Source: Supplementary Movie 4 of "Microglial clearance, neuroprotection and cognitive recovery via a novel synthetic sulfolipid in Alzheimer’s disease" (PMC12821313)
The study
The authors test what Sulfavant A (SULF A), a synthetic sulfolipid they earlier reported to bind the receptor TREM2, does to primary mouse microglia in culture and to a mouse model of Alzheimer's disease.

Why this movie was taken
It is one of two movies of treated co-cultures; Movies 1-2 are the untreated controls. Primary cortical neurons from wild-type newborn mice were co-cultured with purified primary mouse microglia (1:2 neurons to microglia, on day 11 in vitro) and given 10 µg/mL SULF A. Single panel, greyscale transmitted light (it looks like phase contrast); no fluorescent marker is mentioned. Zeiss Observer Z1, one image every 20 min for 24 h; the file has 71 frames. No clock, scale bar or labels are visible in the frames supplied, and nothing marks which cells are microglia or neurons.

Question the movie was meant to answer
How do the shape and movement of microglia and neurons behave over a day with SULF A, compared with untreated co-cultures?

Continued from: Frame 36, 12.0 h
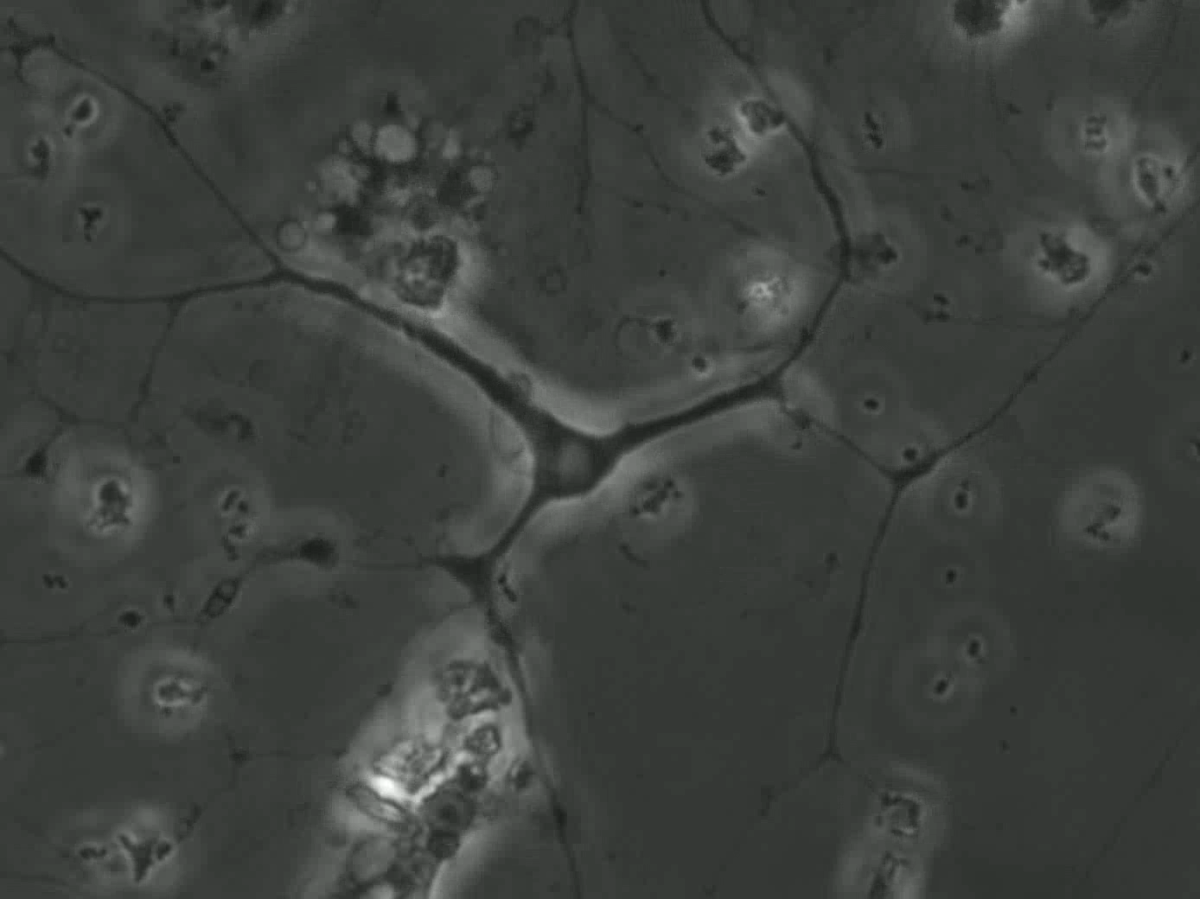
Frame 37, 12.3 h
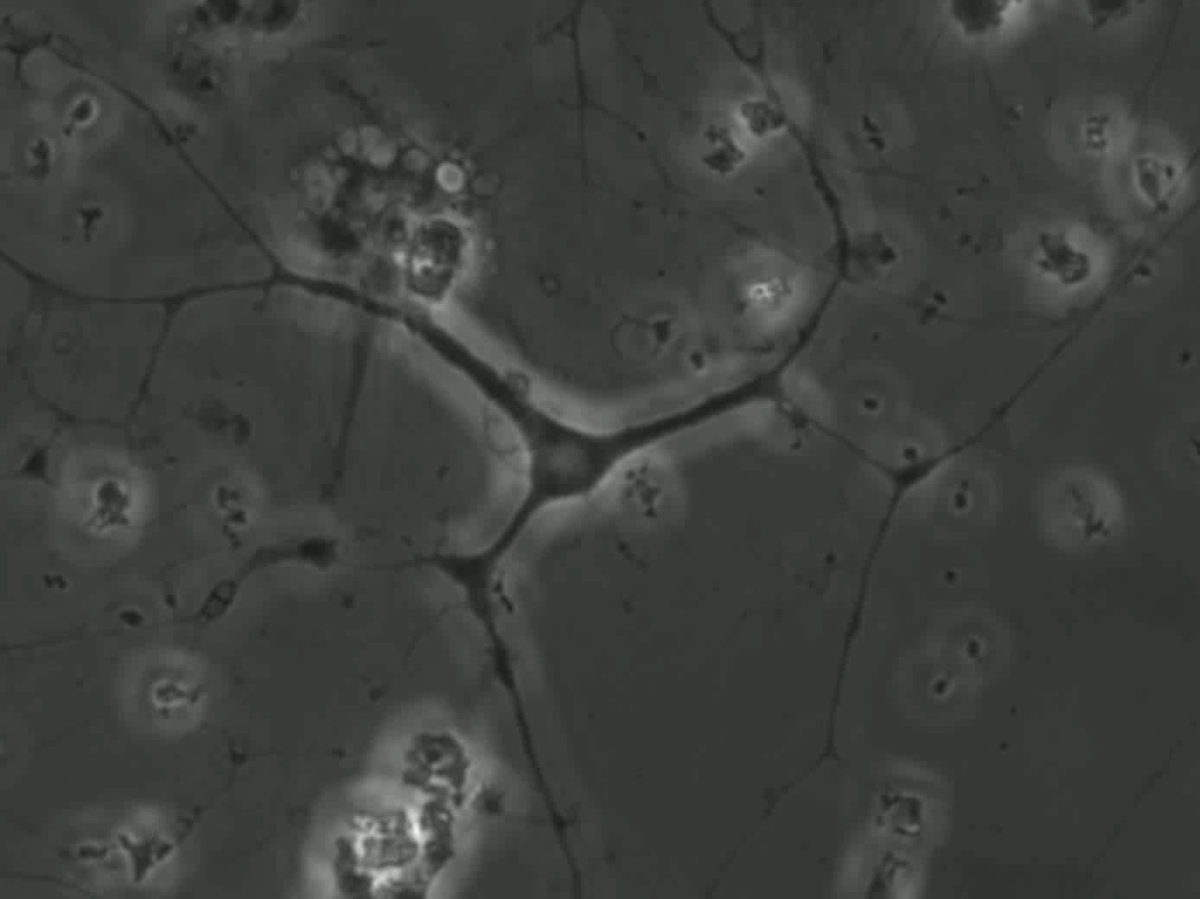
The newly arrived phagocyte pulls back from the descending process within 20 minutes and takes the collected debris with it, so its advance was a brief, gathering contact. The bodies move away together and its broad outline contracts, as actomyosin contraction with released adhesion would produce. The small dark body plucked from beside the process trails behind, still joined to it by a thin thread that may be a retraction fibre or an adhesion being stretched. The neurite is unbroken. Its middle now lies slightly nearer the withdrawing cell's side than during contact, so my reading that the cell was pulling on it is doubtful; it may have been pushing. A swelling on the process sits farther from the soma, perhaps through retensioning or transport. Where the cell lay, a thin, beaded neurite from the junction can be seen again, so even this fine branch survived.

The cargo-laden cell gathers its vacuoles closer to the neurite. Across from it, a straight, dark-tipped process about two soma widths long has appeared, flanked by a faint streaked film. This is fast for neurite outgrowth, so it is probably a microglial protrusion passing across the neurite, like the filmy fringe at 5.1 h, though its origin is hidden.

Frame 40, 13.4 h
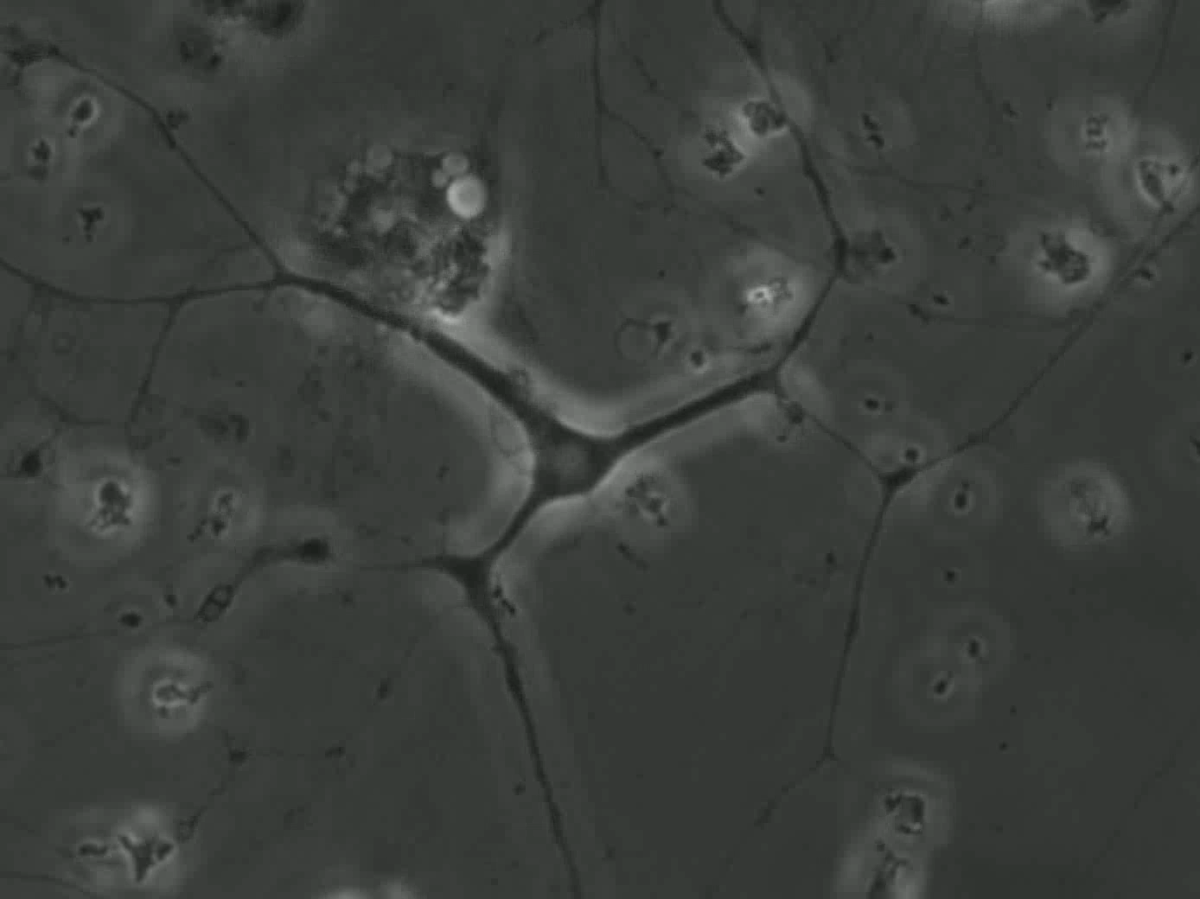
The debris-collecting phagocyte carries its load out of the field, and by 13.4 h only its halo remains at the edge of view. The three bodies that lay below the neuron for half a day are gone with it and their place is bare, as expected of clearance, although uptake itself is not resolved. The small dark body from the descending process is still beside the cell at 12.7 h, so it probably leaves too. The descending neurite stays continuous, again showing contact without severing. Its swelling becomes longer and thinner, perhaps as tension or cargo redistributes.

The first loaded cell remodels its membrane much faster. Vesicles fan out from its far side at 12.7 h, one very large pale vacuole bulges there at 13.0 h, and by 13.4 h the cell is compact, with a smaller, bright vacuole just inside its edge. Vesicle fusion, fluid uptake by ruffles or blebbing could cause the bulge; its fate is unclear. The dark-tipped process across the neurite fades, returns, then vanishes by 13.4 h, leaving a faint speckled film. This brief life supports a microglial protrusion.

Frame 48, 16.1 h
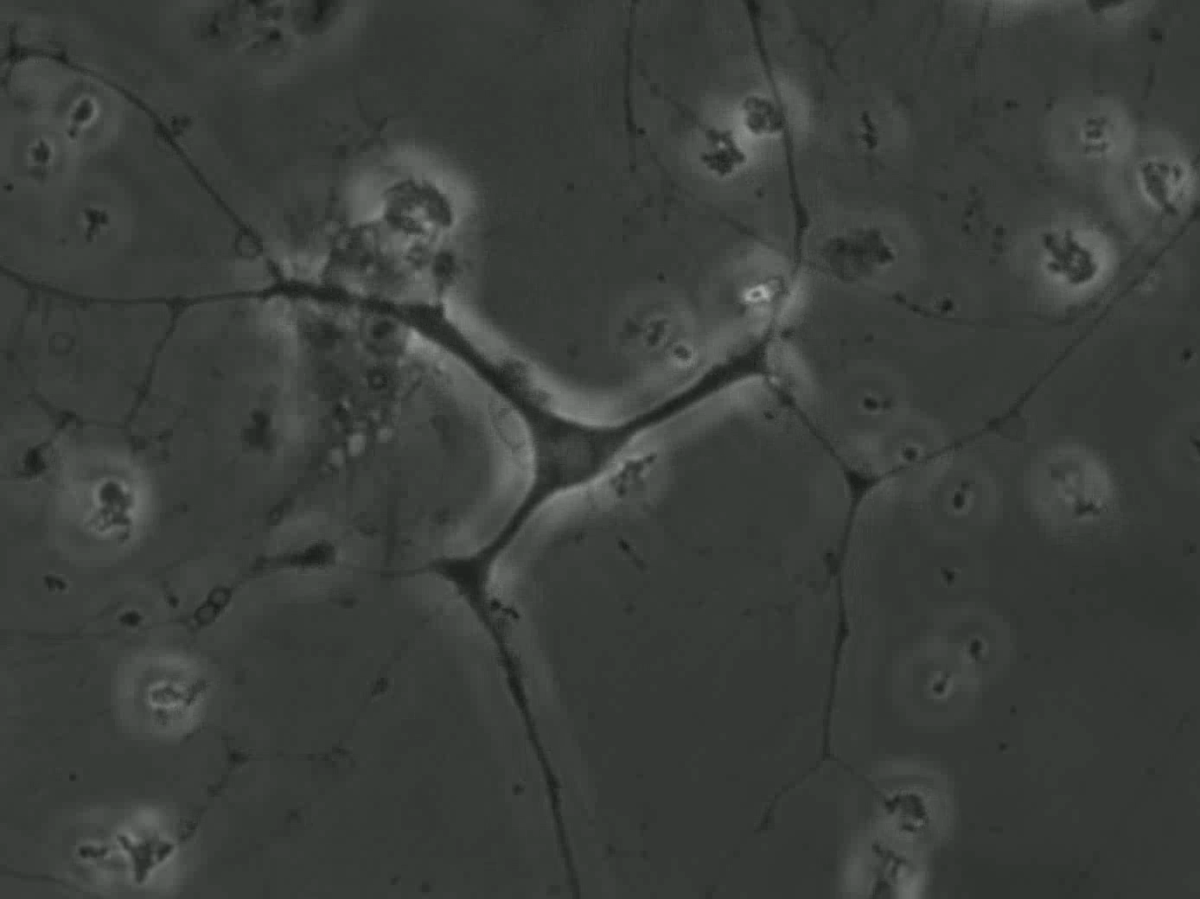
The first loaded phagocyte, probably a microglial cell, moves its body across the neurite. As it starts, the granular oval body parts from it, sliding about a soma width away from the neurite between 13.4 and 14.4 h and gaining a bright halo. It may be shed cargo or a separate rounded cell. A small dark body tethers it to the neurite, which kinks toward that tether, consistent with a pull, but stays continuous.

From 13.7 h film spreads on the opposite side, and by 16.1 h vesicles fan out there. A round, ringed body with a dark central spot, probably the nucleus with its nucleolus, sits on the original side until 15.4 h, overlies the neurite at 15.8 h and is across by 16.1 h. Actin-driven spreading then contraction could carry the contents over, making the earlier film and dark-tipped process likely scouting protrusions.

Beyond the neurite, speckled arms approach a haloed body that had been still. It begins to shift at 14.1 h, is nearer at 14.4 h and lies among the vesicles at 14.7 h, drawn about two soma widths in 40 minutes. This is probably capture by a retracting protrusion; engulfment is not resolved.

The right-hand junctions shift farther toward the soma, and a small debris clump comes to rest against the soma, which stays intact.

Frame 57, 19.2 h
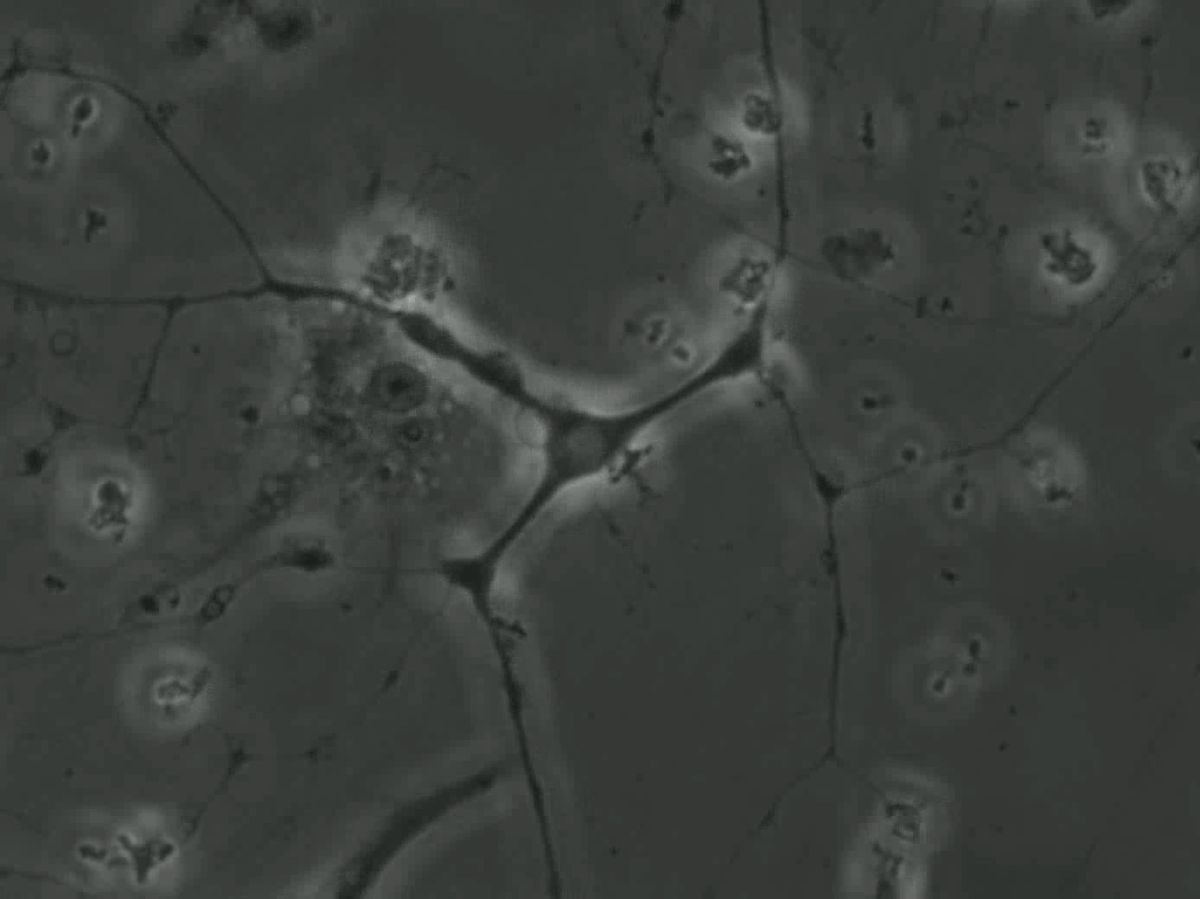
The loaded phagocyte completes its crossing of the neurite and flattens on the far side. Its ringed body moves clear of the process and its dark central spot sharpens, supporting a nucleus with a nucleolus rather than a phagosome. Most vesicles trailing on the original side clear between 18.5 and 19.2 h, consistent with rear contraction. Such broad spreading argues against death, though a flat astrocyte-like cell is also possible. The haloed clump stays behind, so it is probably separate or shed; once its tether lets the neurite's kink relax, around 17.8 h, it is drawn toward the neurite and becomes more granular.

The vacated neurite is thin but continuous, so its earlier thickness was partly the overlying cell.

Another cell arrives near the descending process: a ruffled, filmy edge at 18.2 h gives way to a smooth, thick spindle reaching close to the process by 19.2 h. This is too fast for neurite growth and suggests a migrating, probably microglial, cell whose lamella has contracted.

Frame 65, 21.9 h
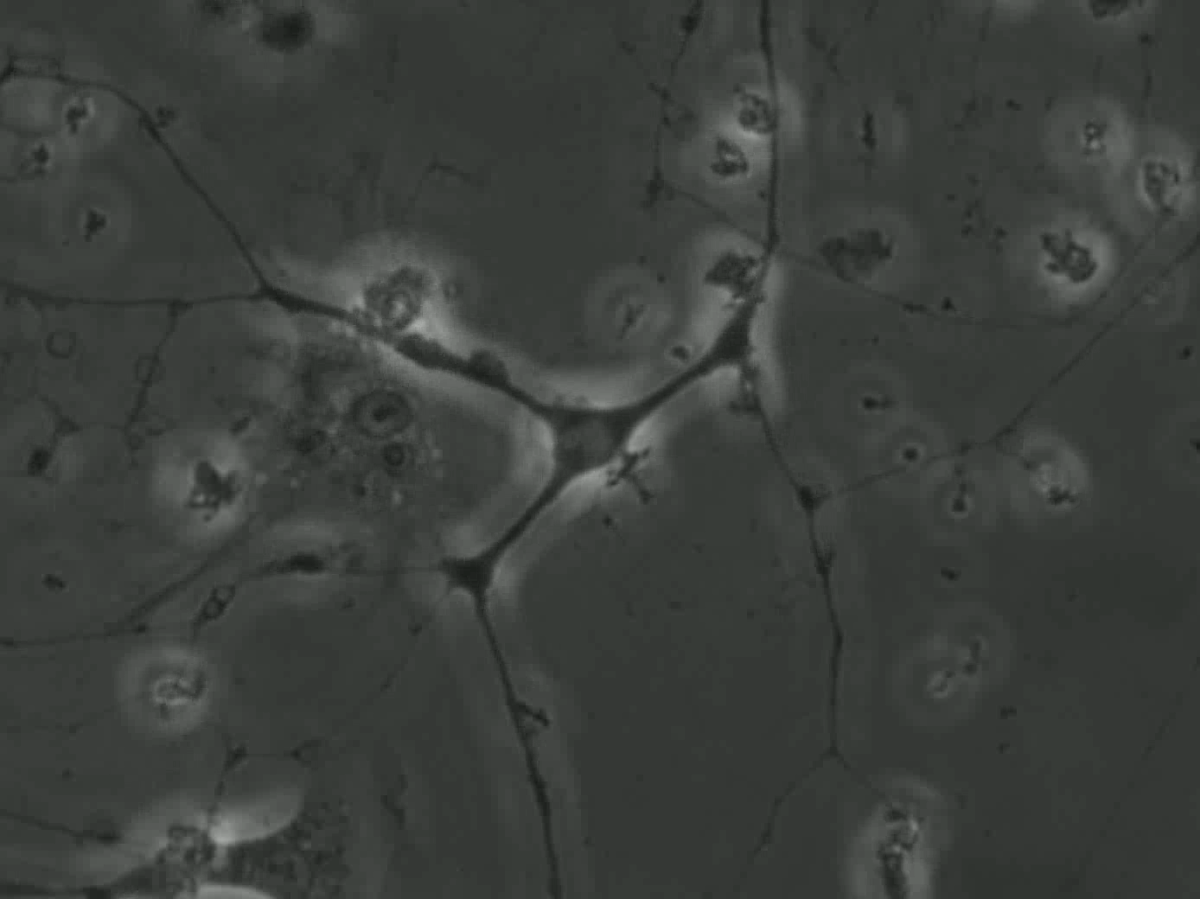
The spindle withdraws from the descending process almost at once: by 19.5 h only a faint trace remains, and the neurite is unbroken. Actomyosin contraction with loss of adhesion would do this. Meanwhile a bright-edged cell, perhaps the spindle's owner, enters below and reaches a clump of small bodies by 19.9 h. This clump had been motionless until then; now it deforms, rocks with the cell's edge and by 21.9 h has been shifted about half a soma length beside a broad, granular body with rounded lobes. The cell is therefore probably another phagocyte handling debris, although the clump stays at its edge and engulfment is not shown.

The flattened phagocyte stays beside the neurite. Dark bodies in its trailing arm clear by 20.2 h, leaving a straight, thin process, consistent with rear contraction. A haloed clump on its far side, unmoved until about 21.3 h, then travels toward it and becomes angular, more likely pulled than crawling after so long at rest.

A small body slides steadily down the descending neurite, away from the soma, far slower than typical fast axonal transport, suggesting a crawling or surface-carried body. The right-hand junctions draw toward the soma, while the neuron's main branches hold.

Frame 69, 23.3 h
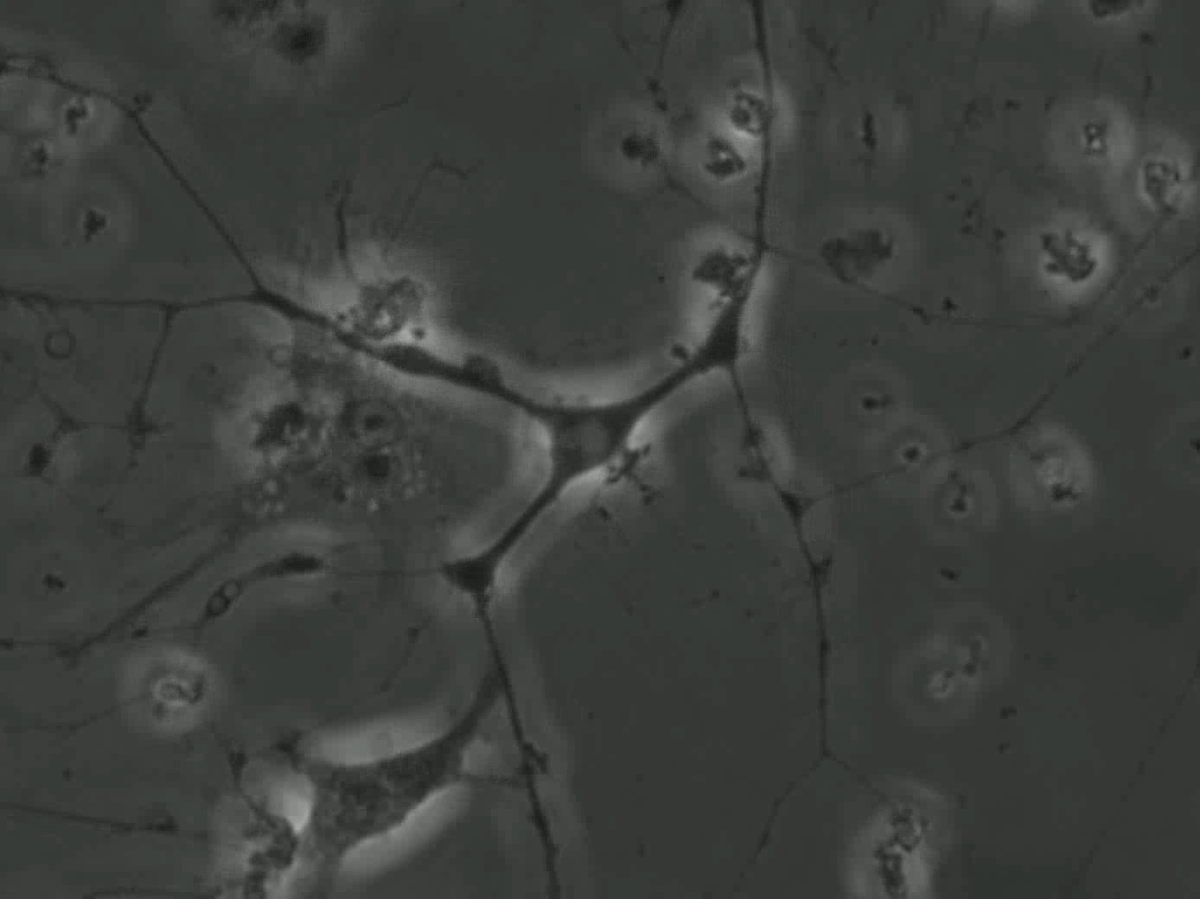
The granular cell from below, probably a microglial cell, surveys the descending neurite with a fast reach-and-retract cycle. It extends to the process by 22.3 h, becomes a thick rod by 22.6 h, then swings its body up along the neurite almost to the junction by 23.0 h, bowing the process around it. By 23.3 h the body has pulled back, leaving a tapered arm and a thin side thread on the neurite, the thread ending beside the small body that had slid down it. Actin-driven protrusion, adhesion and rear contraction would produce this. The debris clump is not left where it was: it trails at the cell's rear arm and is dragged along, ending against the cell body as it contracts. The neurite remains continuous, and the small body on it has not been taken.

Meanwhile the flattened phagocyte gains the haloed clump, which covers about two soma widths in little over an hour, loses much of its halo and lies among vesicles beside the ringed nucleus by 23.0 h. This suggests capture, though it could lie on top.

The neuron's main framework holds; attributing any behaviour to SULF A needs comparison with untreated cultures.

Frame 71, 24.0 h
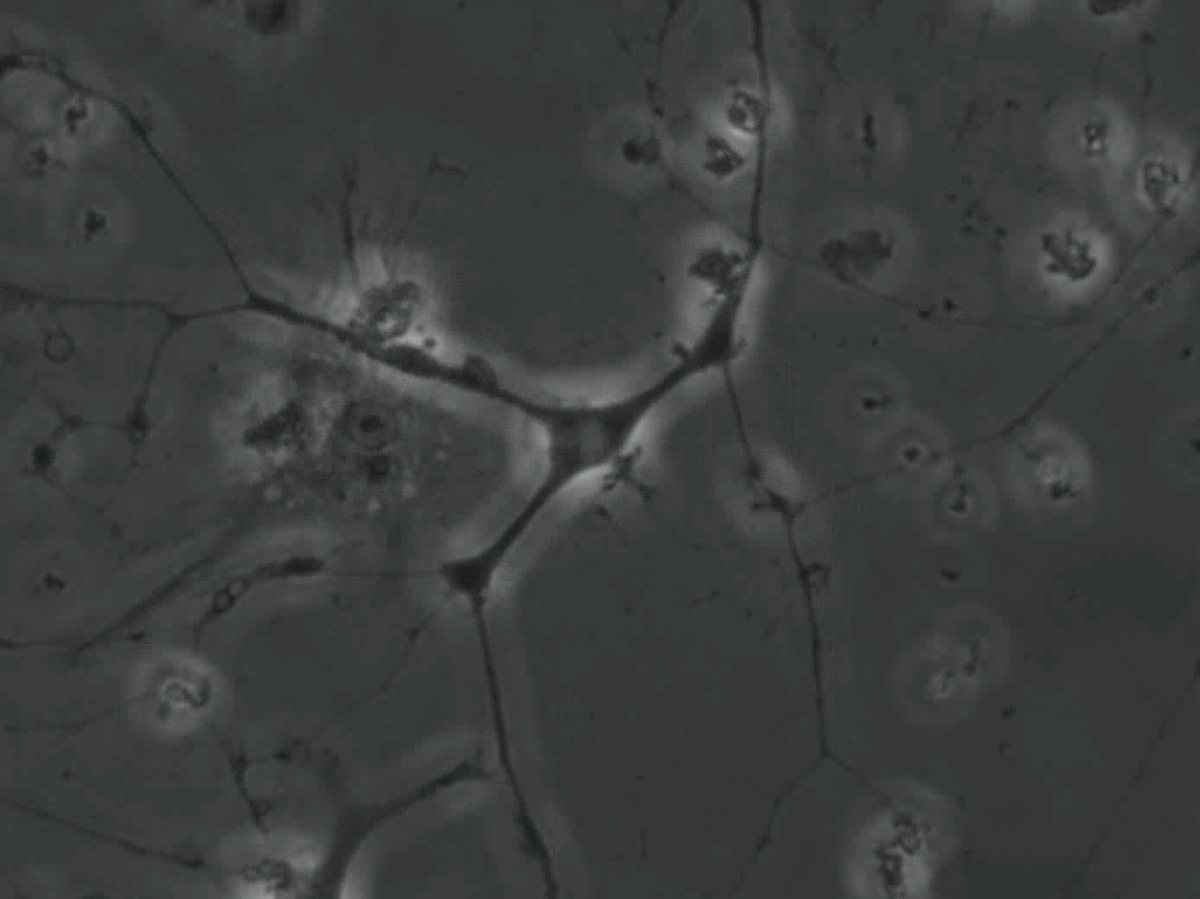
The granular, probably microglial cell ends its visit to the descending neurite by withdrawing in stages and probably strips off a small body as it goes. Its tapered arm and side thread are largely gone by 23.7 h. By 24.0 h most of the body has slipped out of view below with the dragged clump, leaving a slender arm with a blunt, forked tip just short of the process. Rear-directed contraction with lingering adhesion, or a renewed reach, could produce this. The neurite now bows toward that tip, consistent with a pull through a thread too fine to see, but it remains unbroken. The small body the neurite carried becomes an ill-defined smear joining process and cell at 23.7 h and is gone at 24.0 h. The swelling lower down was already separate, so the body was more likely pulled off than slid onward. The thin, beaded neurite from the junction is still in place.

The flattened phagocyte keeps the arriving clump as dark, granular material while nearby vesicles regroup, supporting capture but not proving digestion. Fine fibres still splay from the haloed mass across the neurite, perhaps filopodia or retraction fibres.

The neuron's main framework survives the day of repeated contacts.

